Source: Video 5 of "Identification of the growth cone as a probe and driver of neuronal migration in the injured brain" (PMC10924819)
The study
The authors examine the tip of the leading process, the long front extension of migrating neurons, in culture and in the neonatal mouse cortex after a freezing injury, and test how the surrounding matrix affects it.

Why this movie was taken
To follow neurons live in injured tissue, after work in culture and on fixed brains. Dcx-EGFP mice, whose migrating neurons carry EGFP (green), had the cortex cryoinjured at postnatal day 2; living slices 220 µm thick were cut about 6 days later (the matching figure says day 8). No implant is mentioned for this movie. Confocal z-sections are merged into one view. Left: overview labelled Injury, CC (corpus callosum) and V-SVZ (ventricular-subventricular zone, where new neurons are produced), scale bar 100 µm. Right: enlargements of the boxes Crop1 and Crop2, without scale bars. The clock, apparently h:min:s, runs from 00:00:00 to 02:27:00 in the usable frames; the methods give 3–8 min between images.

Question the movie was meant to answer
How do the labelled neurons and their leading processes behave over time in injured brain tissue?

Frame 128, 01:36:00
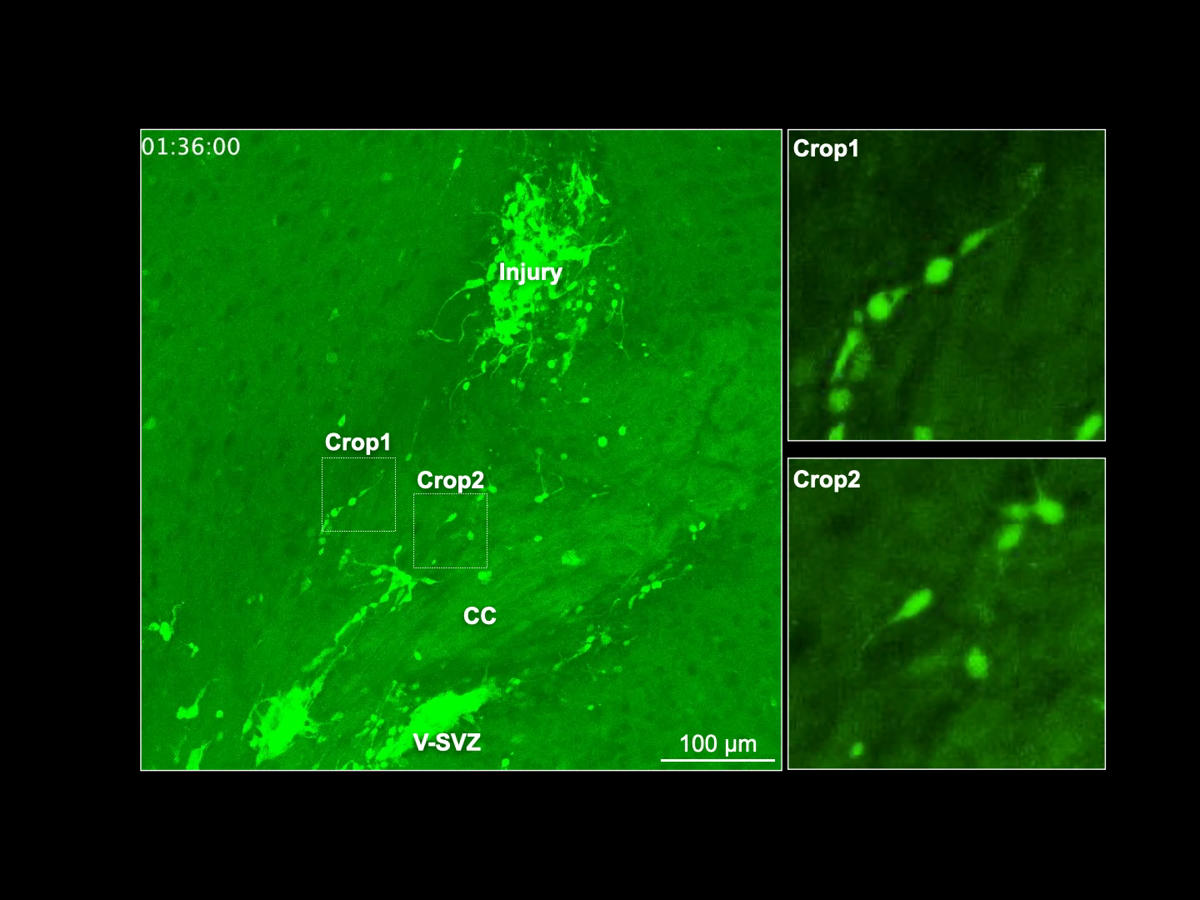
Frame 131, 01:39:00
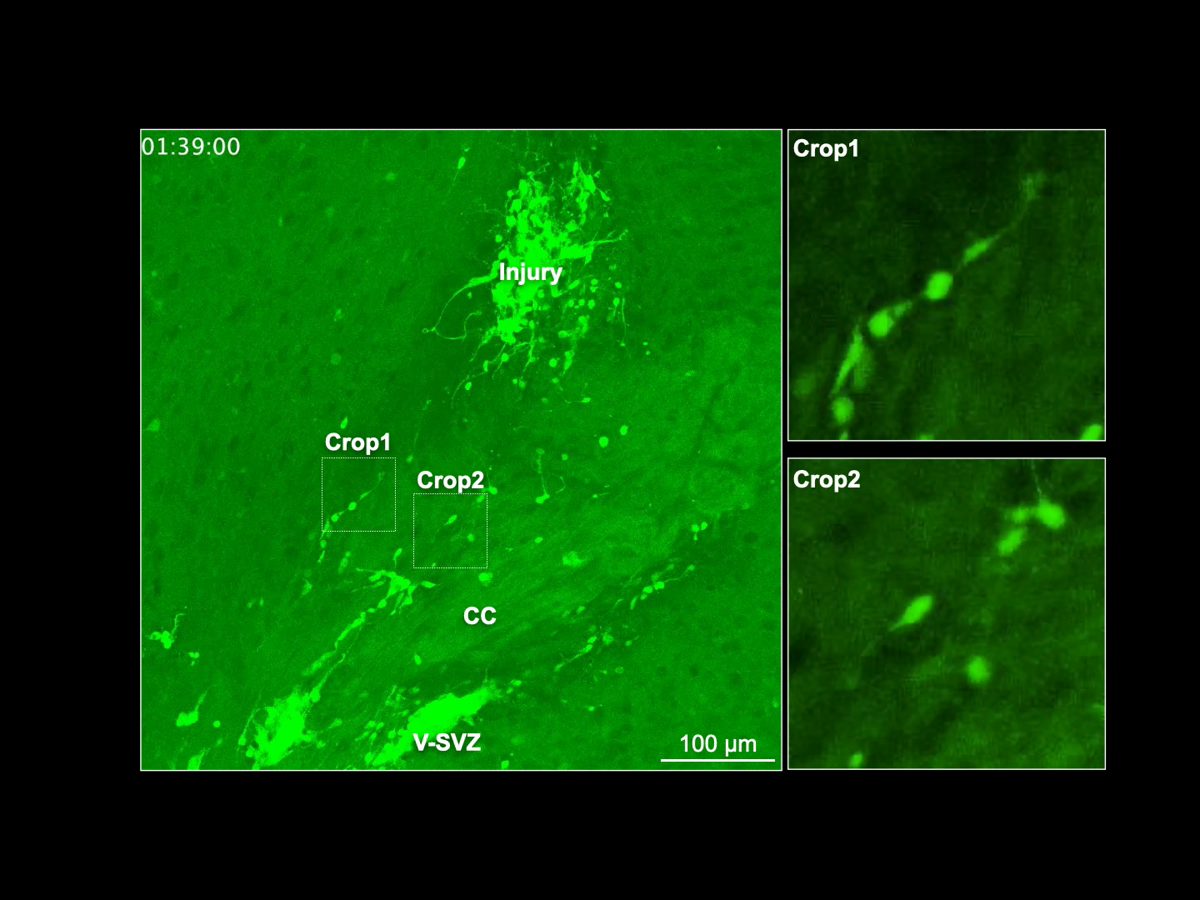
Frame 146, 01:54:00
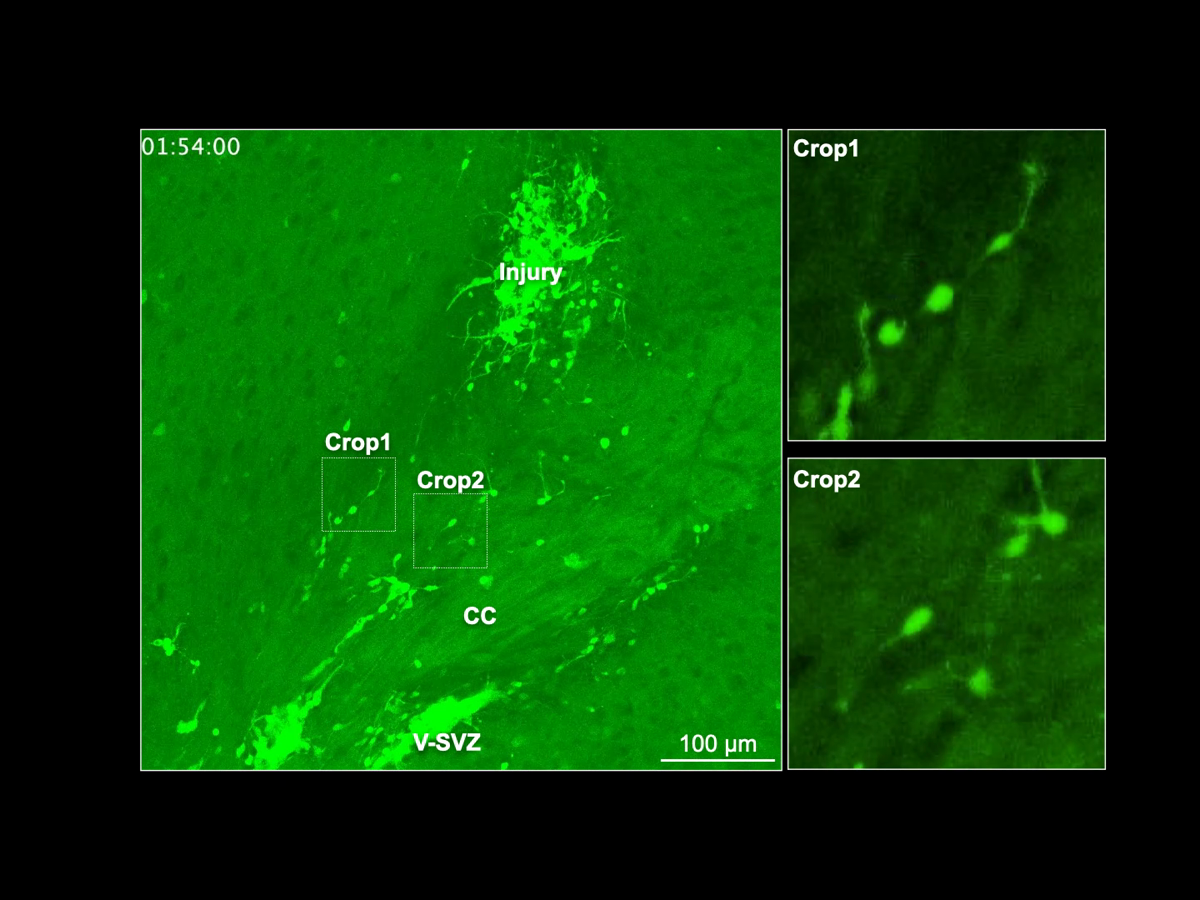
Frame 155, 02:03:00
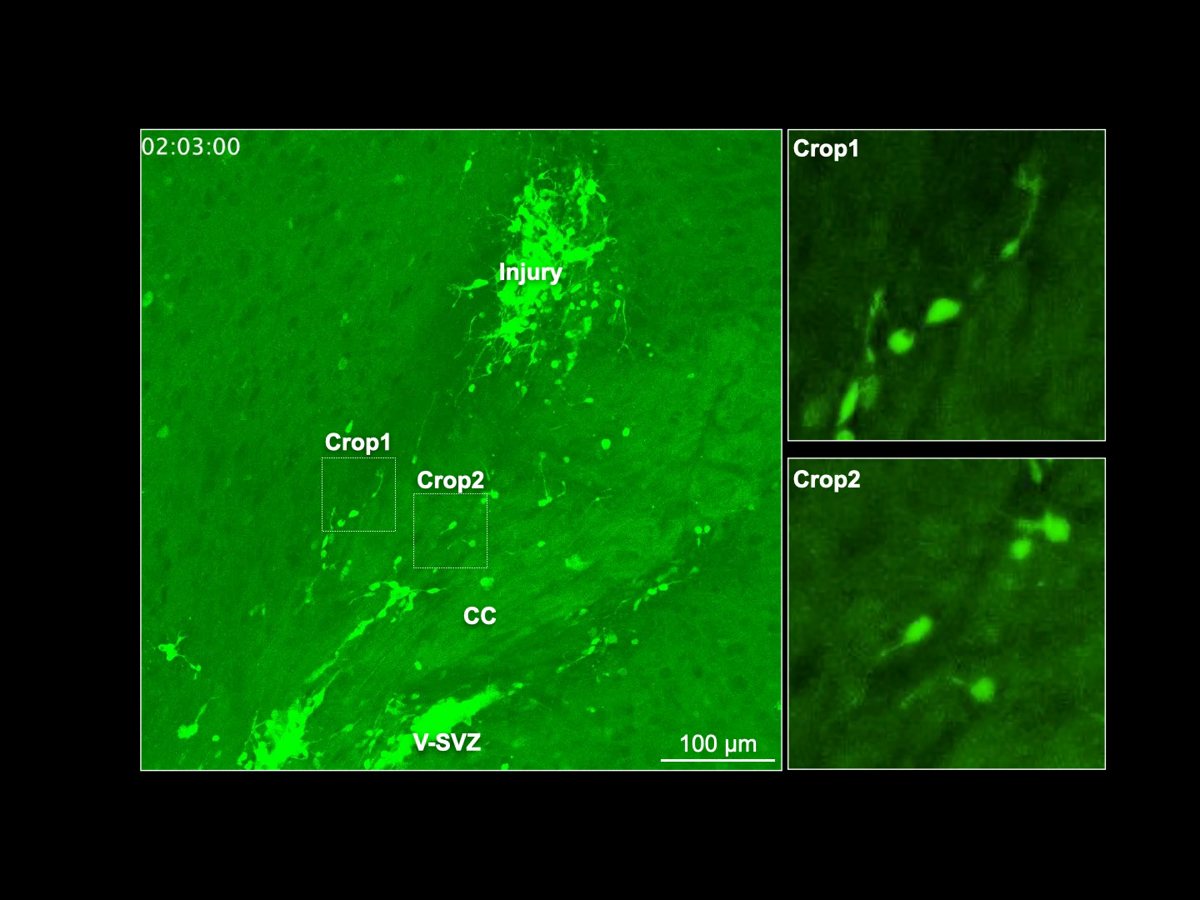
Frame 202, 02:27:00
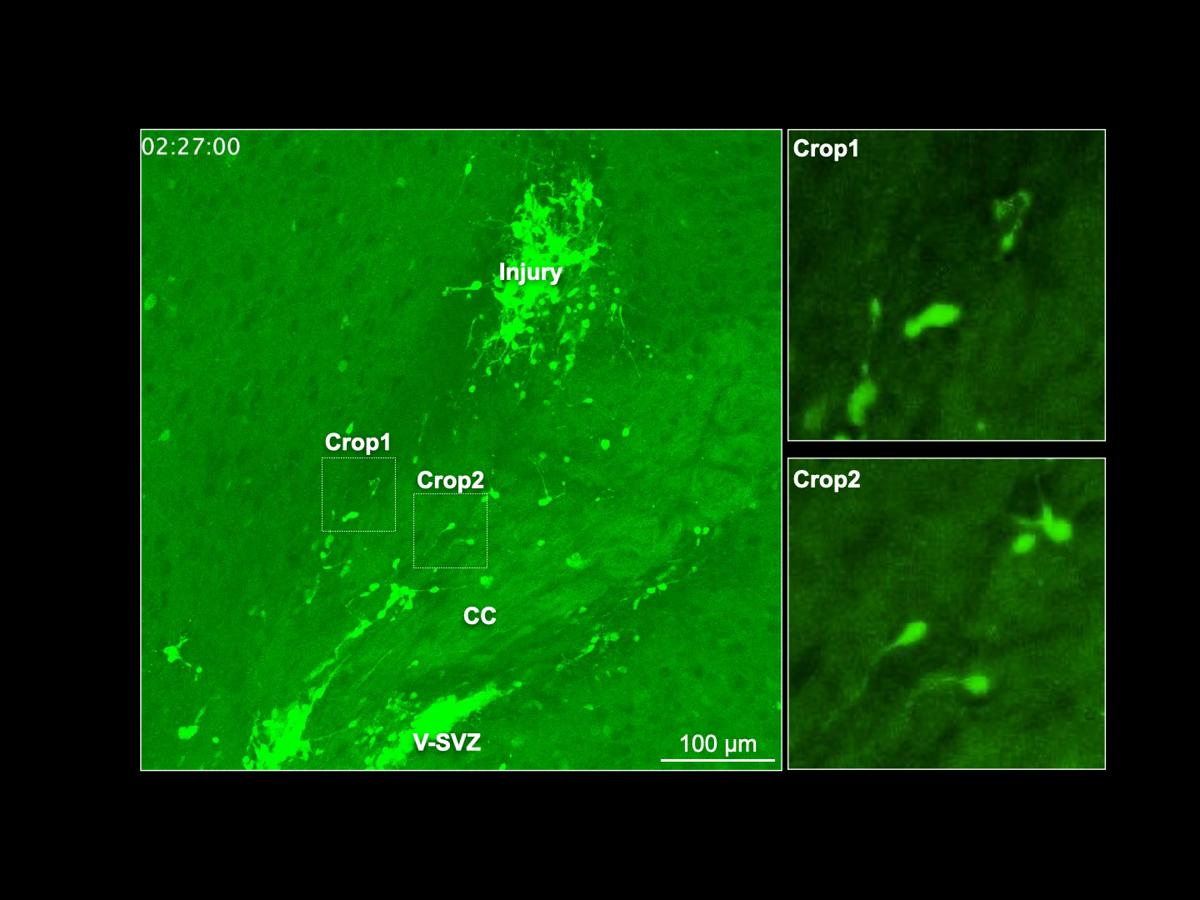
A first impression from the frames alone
The second migration cycle of the lead neuron fails: the swelling runs about 24 µm ahead, loses volume, and the soma never follows. Frames: in the first cycle (about 00:42-01:18) a swelling separates, then a soma jumps about 15 µm and joins it. In the second cycle, from about 01:27, a swelling emerges and the gap widens from about 12 to 22-24 µm. The swelling shrinks, with faint beads behind it. The soma pushes a short lobe forward (about 02:06-02:24) and partly draws it back. Established knowledge: in V-SVZ neurons such swellings carry the centrosome and Golgi and precede nuclear movement. Inference: one cell provides a successful and a failed cycle, so tip grip, swelling position and nuclear pulling can be compared within it. The failure begins while the tip is still advancing, so tip collapse alone may not explain the missing soma step. A very thin link leaves open that the front belongs to another neuron.

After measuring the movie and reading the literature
Neuron's front advances but its body lags behind
In a slice of injured mouse brain, one migrating neuron's body caught up with a bulge in its front extension once, in about 24 minutes, but its next bulge moved about 20 micrometres ahead and had not been joined 57 minutes later, when the film ends.

One neuron in Crop1 was measured through two swelling cycles; the soma followed in one of two before the film ended. There is no nuclear or centrosome marker, no uninjured slice and no image after 02:27, so failure and its cause are untested.

In the first cycle a swelling separates at about 00:51, lies up to 12 µm ahead, and a soma joins it at 01:12-01:18. Two somata overlap beforehand, so the swelling's owner is inferred. In the second, a swelling separates at 01:30, is 10 µm ahead at 01:45 and 18-20 µm ahead from 01:57 to 02:27, with no soma step in 57 minutes. The reader's 24 µm is slightly high.

The slice deforms during the widening. Background beside the soma moves 30 px and beside the swelling 22-29 px. The soma moves with its tissue; the swelling advances about 6 µm against it. Stretch explains roughly 1 of 7.6 µm, with modest matching quality, and might still have disturbed the cell.

The swelling's signal then falls by about 40%. A bead lies behind it at 02:00, nearer the soma and fainter at 02:03, and a lobe stands on the soma at 02:06, later partly receding. This looks like material returning, but the numbers do not establish it: the bead is far too small for the soma's gain, and shaft and tip gain about what the swelling loses. The reader's version, a soma pushing a lobe, remains open.

No link is detectable from 02:03, yet the link was equally undetectable in the first cycle just before the soma moved. Invisibility does not show a break. The front is not another cell: it buds from this soma and a link is seen until 01:51.

That failure precedes tip collapse is not supported. Until 01:57 the delay was no longer than in the first cycle; the bead and the folding tip come together, which fits the authors' culture result of cone collapse followed by soma slowing.

Fig. 4j shows this very cell, gap included, and describes only a growth cone changing direction. The nearest opened paper reports longer-lasting swellings and longer pauses after JNK inhibition in cultured interneurons. Of four other movies sampled, only Movie 8 shows a swelling, and there the soma follows.

What stands is one well-measured unfinished step. Withdrawal is slightly favoured (about 50%) over a long pause (about 35%). It is a single case of a known kind; longer films with nuclear and centrosome labels would decide.

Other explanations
1. Ordinary long pause cut off by the film: about 35%. Normal pauses average 31 min and swellings 11 min in cultured interneurons (PMC7642122), but that is another cell type, in culture. Not excluded.
2. Process severed, front a detached fragment: about 8%. Link undetectable from 02:03, front folds; but the link was equally undetectable in cycle 1.
3. Front belongs to another neuron: under 5%. It buds from this soma at 01:30 with a visible link to 01:51.
4. Slice stretch makes the gap: small part (about 1 of 7.6 µm, imprecise). Stretch as a trigger of the missing step cannot be tested: the shift (01:36-02:03) overlaps the widening.
5. Soma pushes its own lobe forward, as the reader said: not excluded; as good as returned material on the intensity numbers.
6. Focus or bleaching: unlikely (constant background, brighter shaft), though depth change in a merged z-view cannot be excluded.

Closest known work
PMC7642122 (opened, passages; nearest known): after JNK inhibition in cultured interneurons swellings last longer (11.3 to 18.3 min) and pauses lengthen (31 to 41 min), with shorter swelling distance (13.1 to 11.3 µm). Same: soma step delayed after a swelling. Different: cell type, drug, and no swelling at 20 µm for 57 min.
PMC10924819 (source, opened): pictures the same cell; cone collapse followed by soma slowing in culture.
PMC11790904 and PMC4920171 (search abstracts only, not opened): extension raises tension and triggers the soma step; cadherin loss blocks the soma step without blocking extension.
PMC4422745 (opened, search words absent): no use.
Left as new: one unperturbed V-SVZ-lineage neuron in injured tissue with a followed and an unfollowed swelling in one film.

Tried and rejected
Whole-view drift correction locked onto static text and gave zero. Unmasked windows suggested stretch could explain the whole gap; masking reduced that to about 1 µm. Link loss as proof of severing: rejected, since cycle 1 reads the same. Back-flow as the main cause of the swelling's loss: not supported by the intensity budget. One script failed on an argument and one on an empty array. Crop2: one neuron's forward process looks beaded at about 00:42-01:03 and it later grows one the opposite way; no swelling cycle measured there.

